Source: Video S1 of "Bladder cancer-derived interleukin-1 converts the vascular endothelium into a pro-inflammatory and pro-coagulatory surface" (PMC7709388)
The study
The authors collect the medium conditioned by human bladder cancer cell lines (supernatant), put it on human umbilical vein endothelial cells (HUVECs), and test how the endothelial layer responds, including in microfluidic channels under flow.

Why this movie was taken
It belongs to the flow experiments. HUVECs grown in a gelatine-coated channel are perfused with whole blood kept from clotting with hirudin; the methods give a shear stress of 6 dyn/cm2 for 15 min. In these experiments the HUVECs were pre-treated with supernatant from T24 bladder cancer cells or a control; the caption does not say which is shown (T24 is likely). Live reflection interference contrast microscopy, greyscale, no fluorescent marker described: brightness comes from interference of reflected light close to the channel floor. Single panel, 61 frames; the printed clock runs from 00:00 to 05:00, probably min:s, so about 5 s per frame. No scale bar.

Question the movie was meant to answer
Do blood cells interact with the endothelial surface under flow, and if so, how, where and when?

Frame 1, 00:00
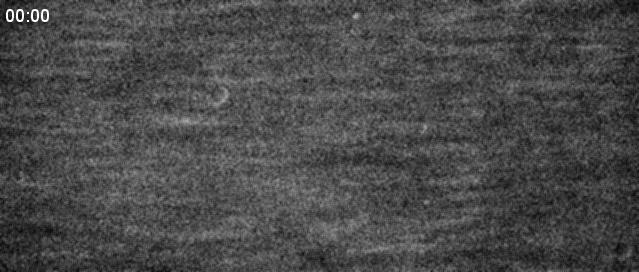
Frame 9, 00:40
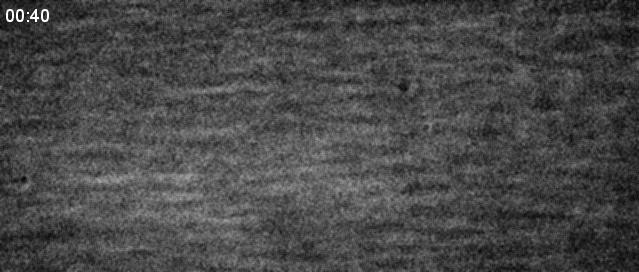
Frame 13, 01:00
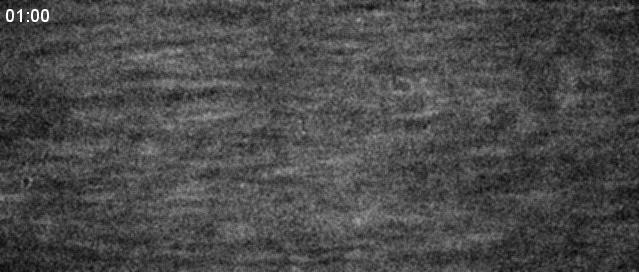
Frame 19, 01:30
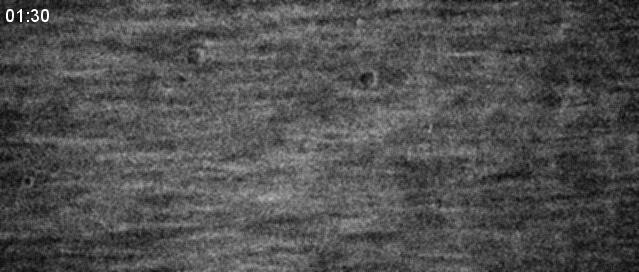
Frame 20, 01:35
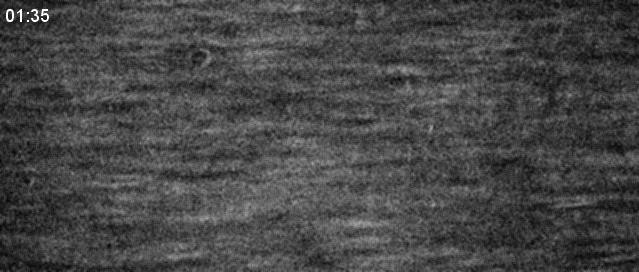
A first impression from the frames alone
Tiny bodies creep downstream while the mid-field cell does not: which is the true reference frame?. Seen, by eye: the most upstream tiny body moves downstream almost steadily by about two to three of its own widths over the movie, with a smaller sideways shift. Another long-lived dot near the upper edge also seems displaced downstream by about 02:15, and the one beside the mid-field cell shifts less. The mid-field cell ends about where it stopped at 00:25. Inference: there are three readings. Platelets may translocate slowly over yielding bonds. The dots may ride on endothelial cells that move or are dragged. Or the whole field may drift, in which case the apparently fixed mid-field cell would have been moving slowly upstream relative to the surface. The unequal shifts speak against pure field drift. The choice changes which cell counts as 'arrested'.

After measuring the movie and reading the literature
One tiny body creeps; the floor does not
In blood flowing over blood-vessel cells, one platelet-sized speck crept slowly downstream for five minutes while six of six trackable patches of the background stayed within two pixels along the flow, so the picture itself was not drifting downstream.

The missing tests come first: nothing in this movie is labelled, and the endothelial surface directly beneath the creeping body cannot be followed throughout. What the body is, and what moves it, is therefore untested.

The question was whether small bodies stuck to the endothelium really move, or whether the field drifts and cells called arrested are misjudged. One small dark spot with a bright ring, near the upstream edge, is seen in most frames and its path scores well above empty windows. It moves about 23 px downstream and 11 px sideways, some 2.5 ring widths. It moves for a minute, nearly stops for another, then goes on. It is the only one: four other small bodies or pairs move 1-2 px along the flow. The dot near the upper edge, named as a second example, moves 10 px across the flow instead.

The reference frame is settled along the flow. Six of six relief regions shift 0-2 px; when the spot's own motion is added artificially, registration recovers it in six of six, and no region matches well at the spot's displacement. Held cells can thus be judged along the flow in picture coordinates to about 2 px. The mid-field cell went about 7 px upstream soon after stopping and then nearly stayed; drift does not explain that.

Across the flow the result is weaker. Three of four other bodies shift 3-4 px and the top one 10 px, so there may be a small common drift plus a local shift at the top. In three of six regions the sideways value is ambiguous. After removing the common part, the spot's angle to the picture's horizontal falls from 23 to about 13 degrees, so its obliqueness says little about guidance.

Is the spot carried by a cell beneath it? A dark line beside it keeps its place for a stretch in which the spot moves 5 px. But one in twenty random patches matches as well, the line may belong to a neighbouring cell, and a nearby bright mark moves part of the way with the spot. Carriage stays possible.

The source paper shows T24 medium weakening endothelial junctions (Fig. 4) and uses the movie for leukocyte recruitment; it does not describe this motion in the passages read. The promised 50 µm arrow is absent, so about 2 µm/min rests on an assumed cell size. Slow platelet migration on inflamed vessels is known (PMC7666582). What remains is one unlabelled example and a useful drift check.

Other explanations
1. Dot carried by a moving endothelial cell: about 30%. For: the top area shifts 10 px sideways while other bodies shift 3-4; the bright mark near the dot moves part of the way. Against: the adjacent dark line stays, but it may belong to a neighbour and only covers frames 17-47.
2. Endothelial structure or debris rather than a platelet: about 15%. Nothing rules it out.
3. Whole-field drift along flow: about 1%. 6 of 6 regions and 4 of 4 other small bodies or pairs speak against it. A fixed optical pattern cannot explain all of this, because the four bodies do move sideways by 3-10 px. A common sideways drift of about 3-4 px is not excluded and is even likely.
4. Noise or tracker artefact: about 1%.
5. Mid-field cell moving upstream because the frame drifts: not supported. Its roughly 7 px upstream shift comes early and then nearly stops, while layer regions give dx -0.2 to +1.5 in the same interval. Settling, shape change or a short crawl is possible; untested.

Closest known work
Nearest: PMC7666582 (passages opened). Platelets on inflamed mouse vessels in vivo are classed as rolling (>5 µm/min along flow), adherent, leukocyte-dependent, or migrating (repositioning by more than one cell diameter). Same: slow displacement by more than one body width on inflamed endothelium. Differs: labelled platelets, genetics, in vivo. Left as new: only one unlabelled example on HUVECs treated with tumour-cell medium, seen by RICM.
PMC7488753 (passages opened): RICM of whole blood with rolling platelets and aggregates on VWF. Differs: no endothelium, higher shear.
PMC4990172 (passages opened): platelets roll and then bind on lymphatic endothelium. Differs: receptor, 50 s-1, fluorescence.
PMC6527389 (passages opened): T cells crawl upstream on ICAM-1 and at first on TNF-activated HUVECs; bears only on the small shift of the held cell.
PMC13731646 (abstract opening only): collective endothelial migration under shear gradients.

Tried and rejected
A simple dark-blob tracker lost the dot in about frames 30-47; replaced by a dynamic-programming matched filter. Masked registration of the dot's neighbourhood gave dx near 0 but r only 0.26-0.39 near the shaded edge, so it is not used as proof. The line's late comparison was dropped (r 0.46 while random patches reach 0.62). My earlier statement that the layer shifts unevenly by 1-10 px everywhere was narrowed: second peaks leave dy uncertain in 3 of 6 regions. The oblique path as evidence of guidance was downgraded. Pure downstream field drift was rejected. Searches returned no identical report.

